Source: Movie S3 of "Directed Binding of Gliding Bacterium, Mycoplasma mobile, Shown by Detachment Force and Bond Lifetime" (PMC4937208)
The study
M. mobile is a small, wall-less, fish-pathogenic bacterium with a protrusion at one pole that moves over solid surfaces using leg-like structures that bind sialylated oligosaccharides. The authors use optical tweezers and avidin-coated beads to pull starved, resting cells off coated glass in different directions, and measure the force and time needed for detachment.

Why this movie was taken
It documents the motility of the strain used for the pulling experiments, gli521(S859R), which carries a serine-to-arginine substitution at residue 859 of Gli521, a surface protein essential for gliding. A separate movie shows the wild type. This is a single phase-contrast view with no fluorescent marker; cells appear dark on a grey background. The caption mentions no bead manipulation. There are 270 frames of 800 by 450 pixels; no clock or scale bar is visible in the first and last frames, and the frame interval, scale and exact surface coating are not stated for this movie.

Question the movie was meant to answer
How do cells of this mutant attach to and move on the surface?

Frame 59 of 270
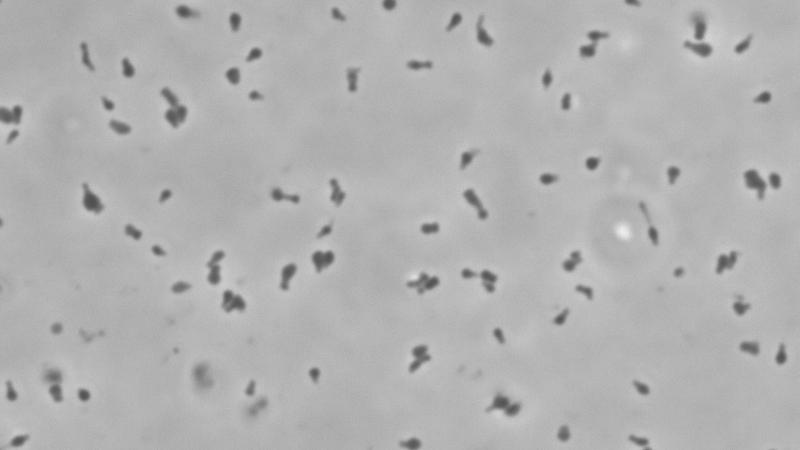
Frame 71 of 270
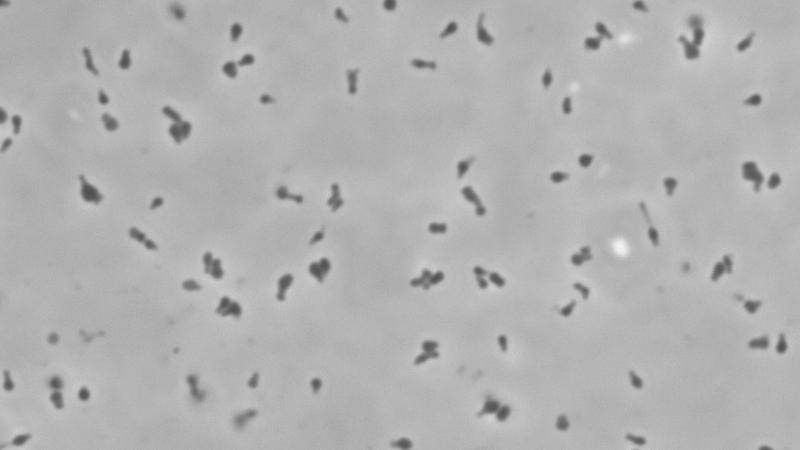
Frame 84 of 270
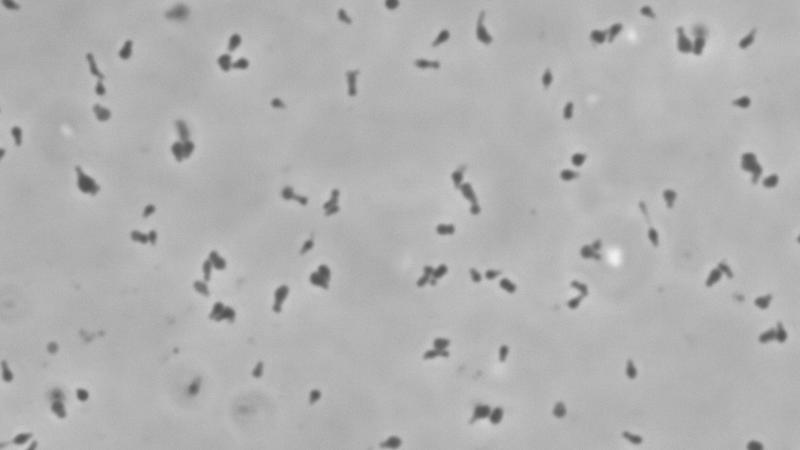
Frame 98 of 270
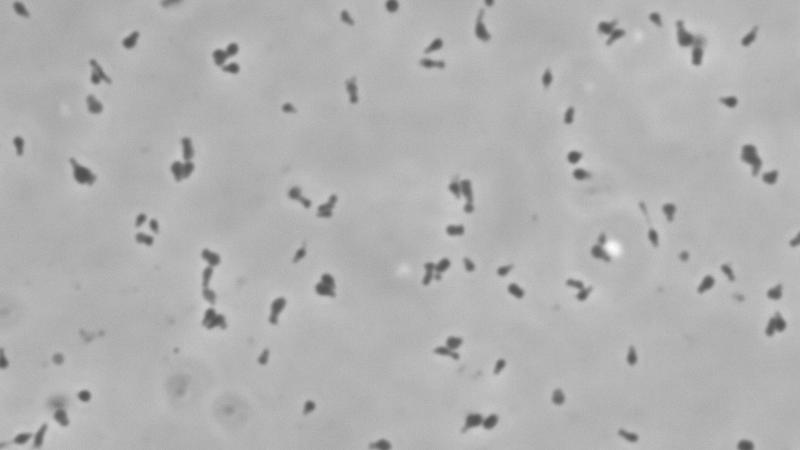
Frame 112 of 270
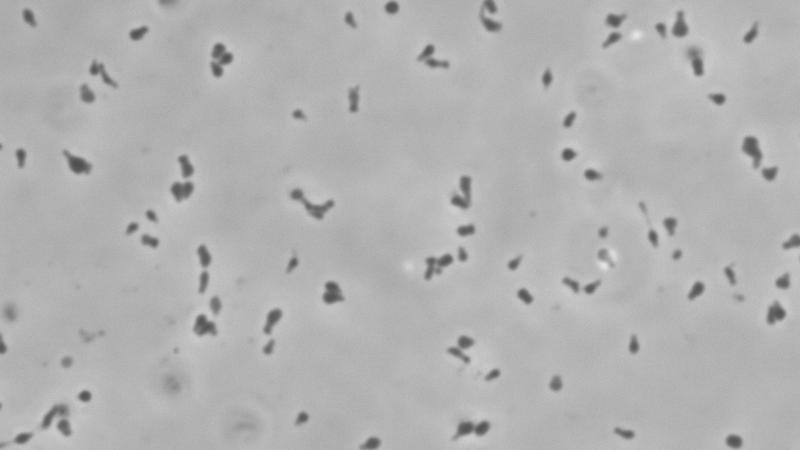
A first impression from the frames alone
A gliding cell appears to lose the glass, leave focus and return about 30 frames later. Seen: from frame 1 to about 54 this small cell travels steadily up and left at roughly glider pace. Around 59-62 it jumps back the other way. It is a blurred disc at 70-71 and nearly invisible at 77-85. A similar small cell refocuses within about a body length at 93-100, and from about 112 it again makes slow, mostly directed progress, later reaching the right-hand cluster. Inference: all its feet released, it diffused above the glass, and it was captured again. The summary states that no clear detachment is seen, so this is a direct counter-example candidate. It would be spontaneous detachment without tweezers, and bears on whether S859R changes foot release. Caveats: the cell was paler than its neighbours from the start, so it may have been weakly held or gliding through few legs, and its identity is not continuous through the dim frames.

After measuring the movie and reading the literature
Small gliding bacterium comes loose, then reattaches
One very small gliding bacterium appeared to lose its grip on the glass by itself, drifted out of focus for about twenty frames, came back nearby and crept on, and at least four wild-type cells in the companion movie also came loose, so the mutation need not be the cause.

Mycoplasma mobile glides because many short legs catch, pull and release sialylated sugars on glass. If all let go together, the cell should float off. The first reader thought one small cell in the gli521(S859R) movie did this and came back. The pixels bear that out for one cell; the suggested link to the mutation does not hold up. Foot release itself, and height above the glass, cannot be tested in this single-plane movie.

From frame 1 to 54 the small body travels 36.5 px net with a persistence of 0.73. Its speed, 0.72 px/frame, is close to the median of 103 glider tracks in the same movie, 0.80. Its path is wobblier than about nine in ten of them, and its long axis follows its travel only part of the time. It then turns back, its one-frame mean squared step rises from 1.2 to 5.8 px2, and from frame 67 it blurs. At 79-80 it is at background level. Frame-by-frame views and a band-passed trace show a faint disc to about 78 and again from 81 a few pixels away; at 87 it is dark again. Its neighbours stay sharp. Until about 104 it jitters in focus without direction (persistence 0.20, direction cosine zero), then calms. Recovery is slow: at 130-150 motion is still poorly directed. By 160-215 it moves 38.6 px net with persistence 0.69. True floaters in the movie have persistence of only 0.09-0.28.

The best reading is loss of grip, a short diffusive excursion and recapture. Seen: directed, undirected, out of focus, undirected, directed. Inferred: that feet released and rebound, and that it is one cell across two blank frames. A long residual tether cannot be excluded. One other floater in the movie also settles and begins directed motion.

The useful control is wild-type Movie S1. The same tracker finds at least four gliders there that move directionally, then wobble and blur. None was seen to return and glide again. So release without tweezers is not specific to S859R, and counts of four and one cannot rank the strains. The tweezers movies cannot test the point.

The source text reports forced detachment, halved binding and gliding of the mutant, and cells released by free sugar, but not spontaneous loss and return. The kind of event is known: M. pneumoniae detaches spontaneously at high frequency without gelatin, and methylcellulose is added to keep M. mobile ghosts on glass. Small mycoplasma fragments can glide, which might explain the small, weakly held body. This is a real, modest, single-cell example of familiar behaviour.

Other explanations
Probabilities are judgements. Rival 3 is a variant of the main reading and is not counted separately.

1. Identity swap: the glider leaves and another small floater lands. About 8%. For: background level at frames 79-80. Against: the trace is within a few px on both sides of that gap, with the same size and contrast, and no second small object in the patch. The chance rate of a swap was not computed.

2. Never gliding, only a Brownian particle near the glass. About 7%. For: wobbly path, poor axis alignment in several segments. Against: 36.5 px net versus ~8 expected, exponents 1.68-1.80; floaters in this movie have persistence 0.09-0.28 and MSD1 5-13.

3. Partial detachment on a long flexible tether. Cannot be excluded in one focal plane. For: stays within ~20 px. Against: defocus to near invisibility.

4. Focus drift or splice: excluded.

5. Knocked off by a neighbour: unlikely; nearest cell over a body length away at frames 54-67.

6. Effect of S859R: not needed, wild type loses gliders too.

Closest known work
Nearest: PMC11984735 (opened). M. pneumoniae cells "spontaneously detach at high frequencies from the observation surface in the absence of gelatin"; controls 51.5% detached without antibody. Same: unforced loss of gliding mycoplasmas. Differs: species, adhesin, population count. Left as new: one M. mobile cell followed through loss and return.

PMC6068192 (opened): M. mobile ghosts; methylcellulose prevents them dissociating from glass; gliding ghosts detach with sialyllactose or anti-Gli349 antibody. Same organism; ghosts, mostly induced.

PMC9282661 (opened): M. pneumoniae cells occasionally detach under flow; small isolated attachment organelles glide on less regular paths. Differs: flow.

PMC6935860 (opened): M. mobile "gliding heads", small pieces that separate from elongated cells and glide; no loss and return from glass in the passages read.

PMC8498583 (opened): M. pneumoniae creeping and detaching under free sialyllactose with a trapped bead.

PMC4937208 (source, opened): forced detachment of starved cells.

Reference 36, describing the mutant, was not reached, nor older non-open M. mobile papers.

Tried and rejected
A first automatic track jumped to a larger neighbour after ~frame 123; it was discarded and redone with hand anchors.

Most automatically flagged track ends in the mutant movie were mergers with other cells or objects already floating; only this one was a glider lost. The detector needs isolated cells, so losses inside clusters, which are common in the mutant, would be missed.

Body axis along travel was dropped as evidence: it fails in several segments.

Higher detachment in wild type was considered and not claimed.

Flow or stage drift rejected: the cell's direction differs before and after, and stuck objects stay put.

Literature searches gave no report of this cycle in M. mobile; only openly licensed papers are covered.

